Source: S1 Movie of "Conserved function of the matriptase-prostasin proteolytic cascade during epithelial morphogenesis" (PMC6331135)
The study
The authors examine two Drosophila serine proteases, Notopleural and Tracheal-prostasin, and ask what they do in the embryonic tracheal system, the network of tubes that becomes the respiratory organ. They use mutants, rescue with human proteases, tagged proteins and biochemical assays. One focus is the apical extracellular matrix, which during embryogenesis includes material inside the tube lumen.

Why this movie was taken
It is the reference recording, without a protease mutation, for comparison with a Notopleural mutant filmed in a separate movie. It shows a tracheal dorsal trunk in a living stage 17 dpy::YFP/dpy::YFP embryo. Green is Dumpy::YFP, the endogenously tagged matrix protein Dumpy; the grey image appears to be transmitted light. Single panel, confocal microscopy at 22°C. The embryo is about 19.5 h after egg laying at the start. The printed clock runs from 000 to 213 min over 66 frames (about 3.3 min apart if evenly spaced). Scale bar 10 µm.

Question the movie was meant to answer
What happens, if anything, to luminal Dumpy::YFP and to the look of the tube interior during this period, and when?

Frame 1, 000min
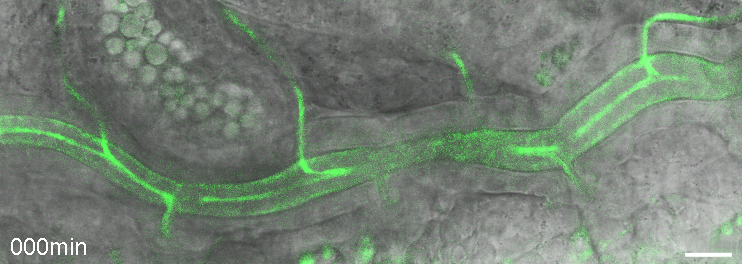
The dorsal trunk is the main airway of the Drosophila trachea, a tube of a single-layered epithelium whose apical surfaces face the lumen. In earlier stages, as known from other work, these cells secrete chitin and giant matrix proteins such as Dumpy into the liquid-filled lumen. This matrix helps set tube diameter and restrain length, and Dumpy, a huge ZP-domain protein, is thought to give it elastic strength. Before hatching the tube must become an open airway, so the luminal matrix is removed, the liquid is cleared and gas enters. The movie sets the normal timing of these steps, against which loss of the protease Notopleural can be judged.

At 0 min the trunk is still in its matrix-filled state. Dumpy::YFP forms a dense core along the tube axis, surrounded by weaker signal across the lumen and somewhat stronger signal near the walls, probably matrix at the apical surface. The core continues into the side branches, so the matrix is shared at the junctions; its gaps probably reflect the tube leaving the focal plane. The lumen is about as grey as the surrounding tissue, without the strong refractile contrast gas would give, so it is still liquid-filled. The glowing spheres nearby are probably autofluorescent yolk in the gut.

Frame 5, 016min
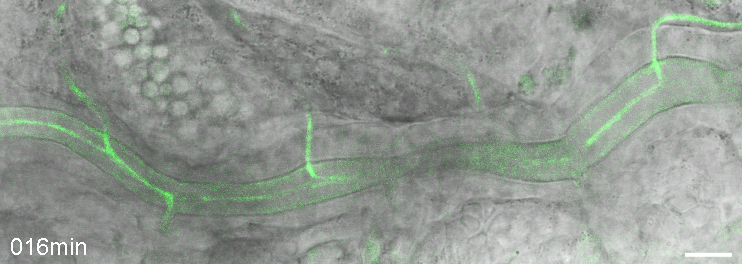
The trunk still holds its organised luminal matrix at 16 min and has not begun to clear its liquid. The Dumpy::YFP core remains a sharp axial strand in several segments and still joins the side branches, and the weaker lines along both walls are still distinct from the haze between them. The lumen keeps the same soft transmitted-light contrast as before, with no gas interface.

Dumpy::YFP loses roughly a third to a half of its brightness in core, wall lines and haze alike, while its layout stays the same. A matrix that was coming apart would be expected to spread or break up, so this even dimming fits bleaching better, although slow loss of Dumpy cannot be excluded. Yolk autofluorescence dims too. The core in the curved segment beside the gut weakens at 8 min and then returns, so focal drift also contributes. One central stretch of core fades more steadily while its neighbour persists, which fits the tube tilting out of focus better than trunk-wide degradation. The trunk's width and course barely change, so its apical wall appears stable.

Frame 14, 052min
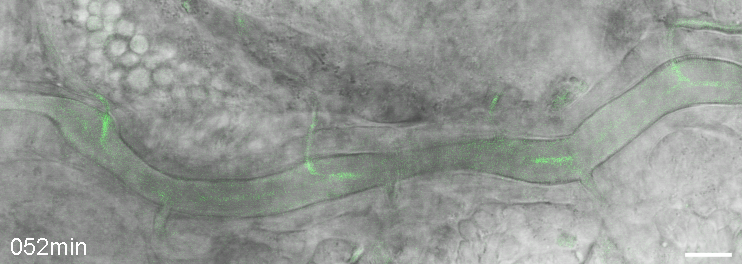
The trunk remains liquid-filled, and its Dumpy matrix keeps its architecture although it is now much fainter. By 52 min the luminal Dumpy::YFP is at about a third of its starting level, yet a thin axial core, flanked by lines along the walls, can still be traced in the sloped segment and in the curved segment beside the gut. It is brightest in short strands near branch junctions, and side-branch strands also persist. Yolk and other tissue have dimmed as well, so bleaching probably explains much of the loss, with gradual proteolysis or loosening still possible.

The gaps are not reliable breaks in the matrix. Core reappears at 40 and 52 min in the central stretch where it had faded, and the core beside the gut disappears at 44 min and is back at 48. The trunk shifts at its bends and the gut contents rearrange, probably through muscle contractions, which are known at this stage, moving the tube through the focal plane. The walls stay continuous, and no gas interface appears, so liquid clearance has not visibly begun.

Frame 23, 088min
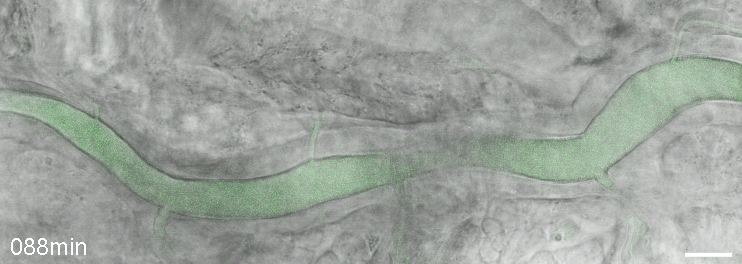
The trunk now dismantles its Dumpy core and fills with diffuse Dumpy::YFP. At 68 min the core and wall-adjacent lines are still present in several segments. By 76 min the core beside the gut is reduced to specks, while the sloped segment keeps a continuous strand, still about 20 µm long at 80 min; only a trace remains at 84 and none at 88. Breakdown is thus not simultaneous along the tube. Side-branch strands fade more slowly and are weak by 88.

The diffuse signal rises about two- to threefold between 72 and 88 min, evenly from wall to wall, while tissue outside the tube does not brighten. Bleaching and focus cannot produce that rise. Proteolysis probably frees soluble YFP-bearing fragments from a matrix whose Dumpy is otherwise immobile in the trachea (PMC10597583). Notopleural is a candidate; it is known to shed Dumpy's membrane-anchored partner Piopio (PMC10597583), but this movie does not identify the enzyme. The rise seems larger than the faint core in this plane could supply, so dequenched YFP, material from outside the plane or new secretion may add to it. No gas interface is visible, so core breakdown precedes liquid clearance.

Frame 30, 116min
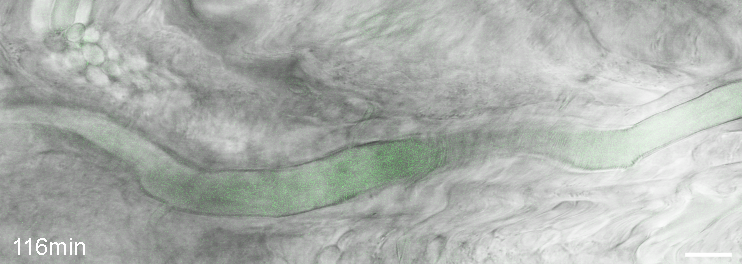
The trunk has finished dissolving its visible Dumpy core but has not yet emptied its lumen. Dumpy::YFP stays spread from wall to wall throughout, and no axial strand returns even when the dim central stretch comes into focus at 92 and 112 min. That stretch then fills with the same even signal, so the released fragments probably share one continuous liquid column.

The diffuse signal peaks around 96 to 100 min and then falls in every segment, by roughly a quarter to a half at 112 min. Tracheal cells are known to take up luminal proteins by endocytosis before the liquid is cleared (PMC10564452), so removal may be starting, but bleaching would also lower the signal. The sloped segment looks especially pale partly because the transmitted-light background brightens there and washes out the overlay. The central trunk still holds clear signal at 116 min.

Yolk shifts repeatedly within the gut, and by 116 min the trunk's bends have moved, probably through muscle contractions. The lumen shows no gas interface, so it is still liquid-filled about half an hour after the core disappeared.

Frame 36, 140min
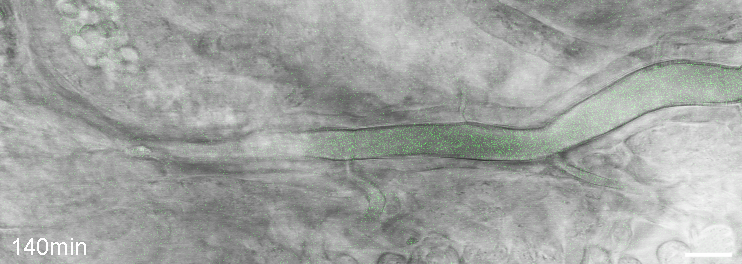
The trunk holds its solubilised Dumpy in a continuous liquid column, and uptake may be slowly lowering its concentration. At 120 min diffuse Dumpy::YFP fills the trunk from wall to wall and enters the side branches, with no core, supporting a shared luminal pool. The signal then falls by about a third by 136 min in central segments whose walls stay sharp. Endocytosis could explain this, but so could bleaching.

The sloped segment that looked pale still carries Dumpy::YFP at 140 min, when its transmitted-light background darkens, so its paleness was largely wash-out rather than local clearance. The speckle at 140 min is probably detector noise after a change in imaging settings, not matrix particles, so brightness before and after that time cannot be compared directly.

Part of the trunk seems to narrow at 132 min, regains its width by 136, then blurs out at 140, probably as body and gut movements tilt it from focus. Fine cross-striations at 116 and 132 min fit taenidia, the cuticular ridges that brace the wall. No gas interface is visible, so the lumen remains liquid-filled.

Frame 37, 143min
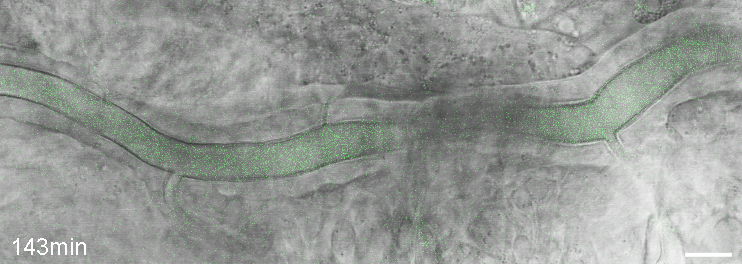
The embryo has moved, probably through a body-wall contraction or its relaxation, while its trachea stays in the same state: liquid-filled and carrying dissolved Dumpy. At 140 min the trunk had been displaced along its axis and straightened. Within about three minutes it slides back by roughly 10 µm and regains nearly the curved course and branch positions it had at 136 min, although it lies somewhat closer to the gut side. The yolk-filled gut loop leaves the focal plane in the same interval. Such vigorous movement is known in late embryos once the muscles are active.

The end of the trunk that had blurred out at 140 min is sharp again and carries Dumpy::YFP evenly from wall to wall with no core, so its faintness at 140 was a tilt out of focus and not local clearance. The weak signal in the middle now coincides with loss of the wall outlines, which means the tube bends out of focus there rather than having emptied. The smooth walls keep their calibre where sharp, and no gas interface is visible.

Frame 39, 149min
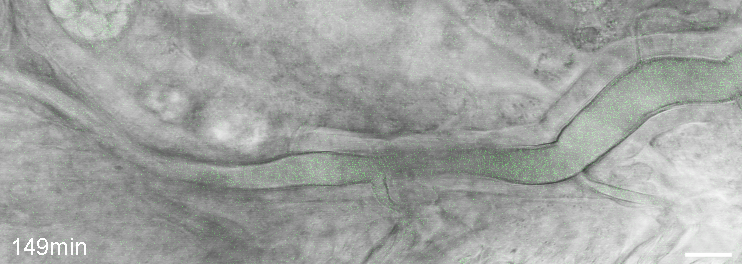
The trunk is still liquid-filled and carries dissolved Dumpy while the embryo keeps moving. The middle stretch that looked nearly empty at 143 min comes into focus at 146 min with sharp walls and even Dumpy::YFP between them. This supports the earlier reading that it had only bent out of focus. By 149 min part of it blurs again, and the opposite end of the trunk loses both its wall outlines and its signal, so that loss is also probably tilt. Yolk-filled gut comes back beside the trunk, as expected if muscle contractions are still shifting the organs.

Side branches carry weak diffuse signal without a core, in line with a liquid pool shared with the trunk. In the sharply focused, sloped segment, Dumpy::YFP looks somewhat paler by 149 min. Endocytic uptake could be lowering its concentration, but bleaching and the brighter transmitted-light background could do the same. No gas interface is visible, so liquid clearance has not visibly begun, about an hour after the core disappeared.

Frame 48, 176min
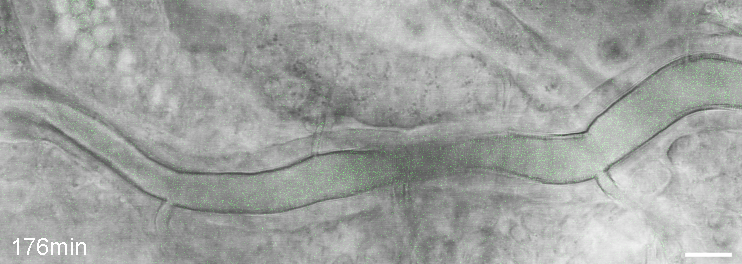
The trunk remains liquid-filled, and its dissolved Dumpy seems to be declining slowly rather than being cleared in one step. The end of the trunk that had blurred at 149 min is sharp by 152 min and carries Dumpy::YFP between continuous walls, confirming that it had tilted out of focus. The sloped segment looks very pale at 158 min but regains signal at 161 min, so that dip was optical. Even so, most of the lumen is modestly fainter at 176 than at 149 min, by about a fifth in the sloped segment, though still above the surrounding tissue. Endocytic uptake would explain a gradual loss, but bleaching remains possible.

At 161 min the trunk briefly returns to nearly its 149 min posture, then settles back by 167 min, as expected if body-wall muscles contract and relax. The wall keeps its calibre where sharp, with fine serrations consistent with taenidia. No gas interface appears, about 90 minutes after the core dissolved, so matrix breakdown and liquid clearance are clearly separate steps.

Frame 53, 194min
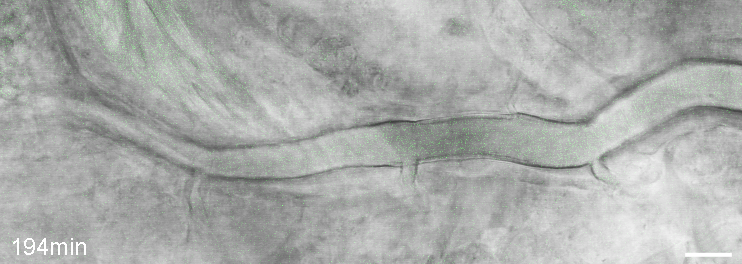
The trunk still holds liquid with residual Dumpy, whose signal continues to fade slowly. At 194 min faint Dumpy::YFP lies evenly between sharp walls in the central trunk, with no core, and the end segments are paler than at 176 min. Gradual endocytic uptake remains plausible, though bleaching and bright transmitted light in the pale stretches could also contribute.

From 189 min the lumen divides more clearly into a lighter and a darker stretch near a central branch, with a fairly sharp edge by 194 min. This could be an early liquid-gas boundary, but the darker patch was already present at 176 min, Dumpy::YFP spans both sides, and neither has the strong refractile walls expected of gas. A shadow from shifting tissue is more likely.

At 194 min the gut contents appear as a streaked bundle that is fluorescent like yolk and lies in the gut's usual place. Yolk spheres were drawn out in the same way at 48 and 132 min, so this is probably yolk moving during the scan, a sign of continuing gut or body movement. The sloped segment looks narrower, but its blurred walls suggest an off-centre optical section rather than constriction.

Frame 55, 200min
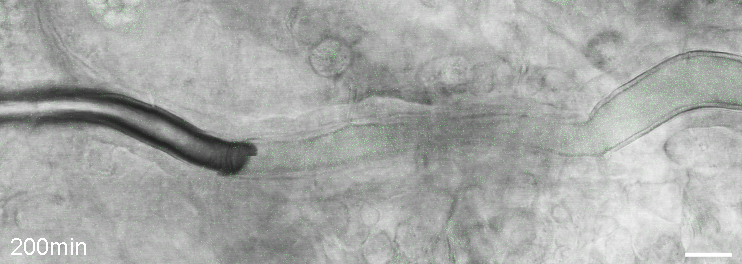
The trunk has started liquid clearance: gas now fills one end of the visible tube, about 110 minutes after the Dumpy core disappeared. At 197 min this stretch still held liquid with faint Dumpy::YFP between thin walls. By 200 min it shows the thick, dark refractile edges expected of gas, ending abruptly at an interface. At least 55 µm of lumen converted in about three minutes, so this is far faster than the Dumpy decline. The gas probably advanced from outside the view, though its origin is not seen. In other work, gas appears within the dorsal trunk as the epithelium absorbs liquid.

The gas-filled lumen has almost no Dumpy::YFP, while the liquid ahead keeps weak signal, so complete Dumpy loss is not required first. The walls hold their calibre. The front's stepped edge may mean it moved during the scan.

The dark patch persists outside the gas, supporting its reading as a shadow at 194 min.

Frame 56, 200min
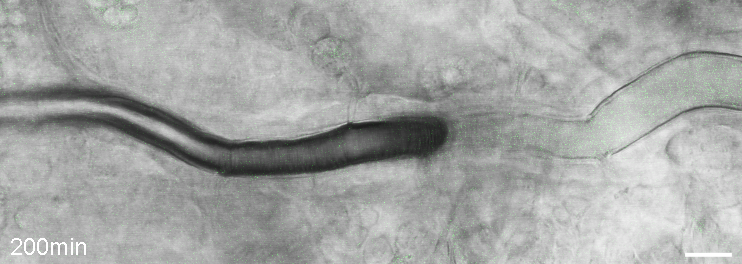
The trunk is rapidly exchanging liquid for gas, and the front is sweeping along the lumen as one continuous column. It gains roughly 40 µm while the printed clock still reads 200 min, so it probably moves at tens of micrometres per minute or faster. Its ragged edge is now a rounded cap, convex toward the liquid, as expected of a meniscus. This direction supports gas spreading from the already filled end rather than forming separately in each segment.

The newly filled stretch loses its diffuse Dumpy::YFP along with the liquid, though refraction at the gas-filled wall may hide some residue. Ahead, the lumen keeps weak signal without obvious brightening or swelling. Epithelial liquid absorption could draw gas forward, but displacement toward unseen parts of the network is also possible.

The trunk keeps its calibre, with cross-striations fitting taenidia, which brace the wall. A narrow side branch the front has passed still has thin, pale walls and is probably liquid-filled, suggesting that the trunk fills first.

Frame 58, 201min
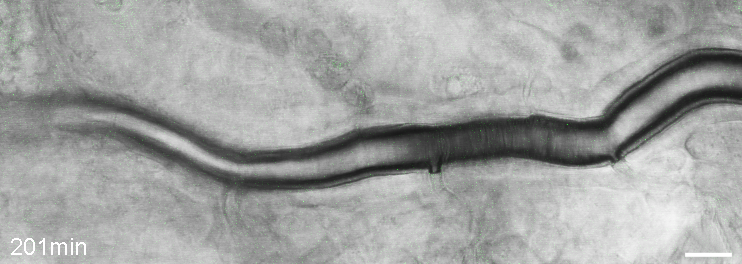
The trunk completes its switch from liquid to gas across the whole visible stretch. The rounded meniscus first advances about 22 µm, then passes the bend and leaves view, at least 40 µm further, by 201 min. It has covered more than 60 µm while the clock reads 200 min, so it moves at roughly 1 µm per second or faster. Its steady direction supports one gas column spreading from the end that filled first. Until the front arrives, the liquid ahead keeps its faint Dumpy::YFP without brightening. Behind it, the diffuse signal is almost gone, so the residual soluble Dumpy probably left with the liquid, although refraction may hide some.

Gas now enters the base of a central side branch as a short dark plug, while the branch beyond stays thin-walled and pale, probably still liquid-filled. The branch at the bend shows a smaller stub, also with a pale, thin-walled tube beyond it. This supports the trunk-first order; narrow branches resist entry more strongly through capillarity and flow.

The trunk keeps its calibre, and the striations fit taenidia bracing the wall against surface tension. The first-filled end blurs, probably by tilting from focus rather than refilling. Absorption by the epithelium remains a likely driver, though not shown here.

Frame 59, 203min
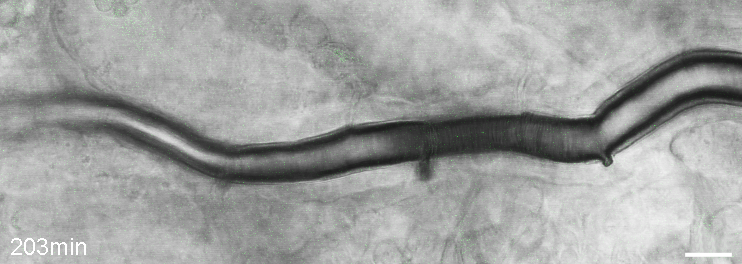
The trunk now stays gas-filled from end to end, and the gas begins to invade the side branches at a much slower pace. The plug at the central branch base roughly doubles, from about 2 to 4–5 µm, between 201 and 203 min, whereas the trunk front covered tens of micrometres in a similar time. The plug also blurs, so a shift in focus may exaggerate its growth. A smaller dark stub at the branch near the bend also looks more distinct. Slower entry fits trunk-first filling: narrow tubes resist liquid flow more, and the remaining liquid may have to leave by absorption across the branch epithelium, which is not shown here.

No liquid returns, and the trunk keeps its calibre and taenidia-like striations, so its wall withstands the new gas-liquid surface forces. The remaining Dumpy::YFP speckle is similar inside and outside the trunk and is probably detector noise. The trunk slides only slightly, probably through muscle movement.

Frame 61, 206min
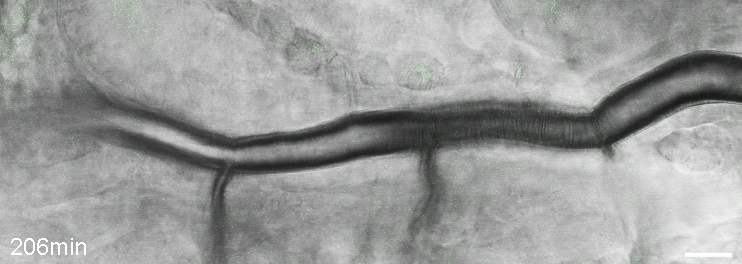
The tracheal network now extends its gas phase from the trunk into the side branches, and each branch seems to fill on its own schedule. By 204 min gas in the central branch lengthens from a 4–5 µm plug to roughly 15 µm. The branch nearer the first-filled end shows only a faint smudge at its base at 203 min, then a dark column to the edge of view, about 18 µm. By 206 min that column has the paired dark edges of a gas-filled tube. The branch near the bend still shows only a short stub, although the rest may lie out of focus.

This corrects my picture of steady, slow invasion: entry seems to stall at the branch base, then jump. Capillary resistance at the narrow mouth, released once liquid can leave by absorption or onward flow, would probably explain that.

The trunk stays gas-filled at its former calibre, with clear taenidia-like striations and no distinct luminal Dumpy::YFP.

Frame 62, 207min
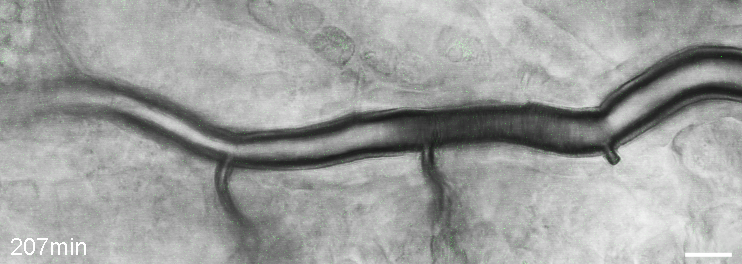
The trachea holds its new gas-filled state, and the embryo's movement now bends the tubes without visibly driving gas back out. The trunk keeps its thick refractile walls and calibre as it shifts slightly. Its first-filled end can be followed further as a paired-wall tube, supporting the earlier reading that its blur was tilt rather than refilling.

The side branch nearest that end changes from nearly straight to curved, yet its base keeps the paired dark edges of gas. Its outer part blurs, probably because the branch leaves the focal plane. The central branch also stays dark, with no clear further advance. At the bend, the short stub sharpens into a blunt plug about 4 µm long. It may have lengthened slightly, but better focus could explain this, and its end could be either a stalled meniscus or the branch leaving focus.

Taenidia-like striations remain in the trunk, consistent with a wall that bends without collapsing. No distinct luminal Dumpy::YFP returns.

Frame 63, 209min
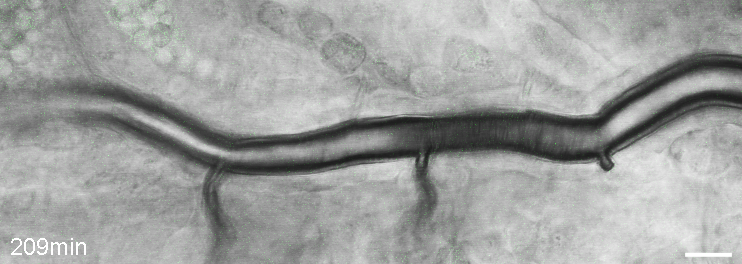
The trachea keeps its gas while the embryo shifts again, and branch filling does not clearly advance. The trunk slides a few micrometres but keeps its calibre, thick refractile walls and taenidia-like striations, so its gas column stays continuous through the bending.

The plug at the bend stays about 4 µm long, with the same blunt, sharp end although the trunk has moved around it. This favours a meniscus stalled at the branch mouth over a tube simply leaving focus. A pale, thin-walled tube was visible beyond the stub at 201 min; it is not in focus now, but no dark blur extends past the plug as an out-of-focus gas tube would produce. The central branch and the one nearest the first-filled end change their angle, and their bases look paler between thinner edges while their outer parts stay dark. Liquid re-entry is possible, but both change together during movement, so tilt is more likely.

Yolk returns beside the trunk with weak fluorescence, while the lumen shows no distinct Dumpy::YFP, so any residue is fainter than yolk autofluorescence.

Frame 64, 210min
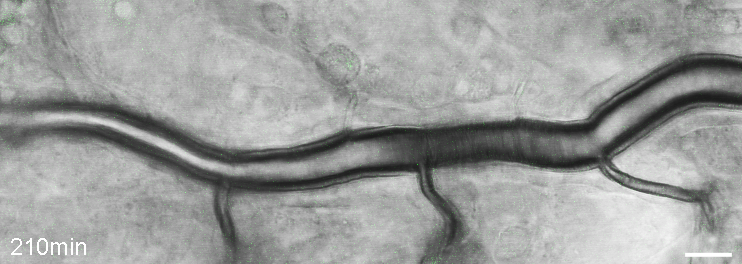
The trachea gasses the visibly stalled branch at the bend. Its blunt plug, about 4 µm long at 209 min, is replaced by a sharp, paired-wall gas tube of roughly 22 µm that ends in a blurred, apparently forked tip. The embryo also shifts, so improved focus may reveal part of this length, but the earlier plug had a crisp end with no dark tube or blur beyond it. A true advance is therefore more likely, and it supports a meniscus held at the narrow mouth that then jumps forward once resistance is overcome. The fork may be where finer branches meet and slow the gas again.

Filling is not complete: two thin branches on the opposite side of the trunk are still pale tubes with faint walls, as expected of liquid. The central branch now shows continuous dark paired edges from its base well outward, and the branch nearest the first-filled end also keeps its dark edges. Their pale bases at 209 min were thus probably tilt, not liquid re-entry. The trunk bends by a few micrometres but keeps its calibre, taenidia-like striations and gas, with no distinct luminal Dumpy::YFP.

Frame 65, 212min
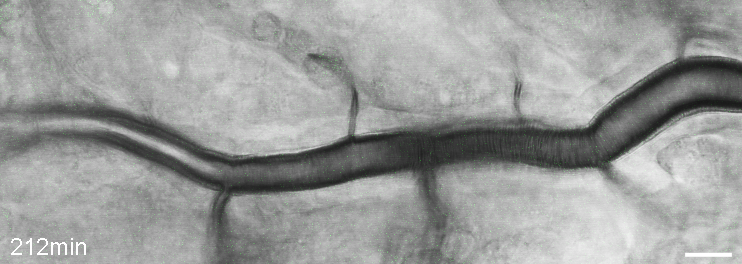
The tracheal network extends its gas phase into thin branches on the opposite side of the trunk. At 210 min two of these were pale tubes with faint thin walls, as expected of liquid. By 212 min the more central one is dark from its base for about 11 µm, with a blurred dark continuation beyond, and the one nearer the bend shows a dark stretch of roughly 7 µm. A third on this side, beyond the bend, appears as a blurred dark stub and may also hold gas. The focal plane has shifted toward them, but focus alone is unlikely to turn visible pale tubes dark. These finer tubes fill about ten minutes after the trunk, consistent with stronger capillary resistance.

The branch at the bend and the central branch blur but keep dark bases, and the bend branch still casts a long dark smear, so they have probably tilted from focus rather than refilled. The trunk keeps its calibre, and sharper cross-striations, fitting taenidia, suggest the focus now grazes its wall. No distinct luminal Dumpy::YFP returns.

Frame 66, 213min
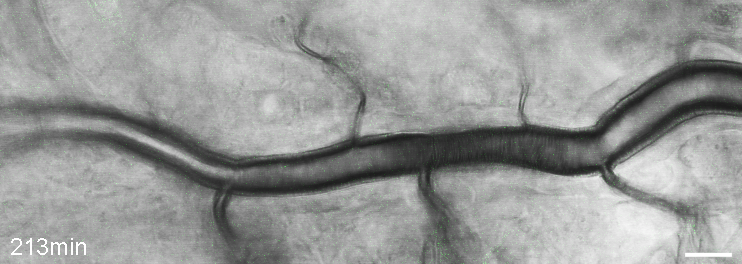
The trachea ends the recording with a continuous gas-filled trunk and gas in at least five visible side branches; a sixth, beyond the bend, is a blurred dark stub and probably also holds gas. The branch at the bend comes back into focus as a paired-wall tube about 21 µm long, close to its 210 min length. This confirms that it had tilted at 212 min rather than refilled. The central branch on the opposite side now shows dark paired edges along a winding path of roughly 30 µm. Much of that path was already a dark blur, so sharper focus probably reveals gas that had arrived earlier. Its neighbour gains little, and its fainter outer part may still hold liquid.

The trunk keeps its calibre and striations, with no distinct luminal Dumpy::YFP. In this reference embryo, the Dumpy core disappears between about 76 and 88 min, last in the sloped segment, soluble Dumpy slowly declines, and gas replaces liquid from about 200 min. Matrix breakdown thus precedes gas filling by nearly two hours, a sequence that probably leaves an unobstructed lumen but does not itself prove dependence or identify the protease.

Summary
The tracheal dorsal trunk is an epithelial airway that is built around a temporary luminal matrix and must become gas-filled before hatching. At 0 min Dumpy::YFP formed an axial core that continued into the side branches, flanked by lines along the walls and a weaker luminal signal. This pattern dimmed to about a third by 52 min, with much of the loss probably bleaching, but core and wall lines stayed traceable in several segments to about 68 min. The core was then lost between about 76 and 88 min, beside the gut first and in the sloped segment last. Diffuse luminal signal rose two- to threefold from 72 min to a maximum around 96–100 min, which probably reflects proteolysis releasing soluble fragments. It fell to about half by 136 min and more slowly until about 197 min while the lumen stayed liquid-filled; endocytic uptake and bleaching could both contribute, and imaging settings changed at 140 min. By 200 min gas had entered one end of the visible trunk, and a single front crossed the rest by about 201 min, at roughly 1 µm per second or faster. Side branches gassed more slowly and unevenly, and at least five in view contained gas by 213 min. The trunk kept its calibre throughout, with taenidia-like striations fitting a reinforced wall. Absorption by the epithelium probably drives liquid clearance, but this was not shown.

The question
The movie answers the descriptive question clearly for this embryo. Luminal Dumpy::YFP goes from an organised core (0 to about 72 min) to an even, wall-to-wall signal (88 min, still present at 140 min), then to a faint residue. The lumen turns from liquid to gas at 200–201 min, when dark refractile walls and a moving interface appear, and gas remains at 213 min. Core loss therefore precedes gas filling by nearly two hours, and complete loss of soluble Dumpy is not required first. In the companion Notopleural mutant movie, pieces of core and side-branch strand persist to 210 min, no rise in diffuse signal occurs and no gas enters, so both steps fail when the protease is missing. The answer is still only partial for mechanism: this movie does not show which enzyme acts on Dumpy, separate uptake from bleaching, or prove that gas filling depends on matrix breakdown.

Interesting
1. Diffuse Dumpy::YFP rises as the core disappears, by more than the faint core in the plane seems able to supply. Dissolution may free mobile fragments, though dequenched YFP, material outside the plane or new secretion could add signal. I am fairly confident of the rise, less of its cause. FRAP or fluorescence correlation spectroscopy before and after core loss, with blots for fragment size, would test mobility and cleavage.

2. The trunk stays liquid-filled for nearly two hours after core loss, then gasses within minutes. A separate trigger, such as switched-on absorption or a change in wall surface, may set the timing; differentiated body-wall muscles are also known to be needed for gas filling (PMC4736026). The delay is clear; the trigger is a guess. Faster, whole-trunk imaging while ion transport, endocytosis or muscle contraction is blocked would help.

3. Gas seems to stall at some branch mouths, then jump: the plug at the bend stayed about 4 µm long until 209 min and was replaced by a column of about 22 µm at 210 min. Capillary resistance could explain this. The earlier plug had no dark blur beyond it, whereas the filled branch cast one even out of focus at 212 min, so I am fairly confident of a true advance. Fast volumetric imaging, comparing branches of different diameter, would test it.

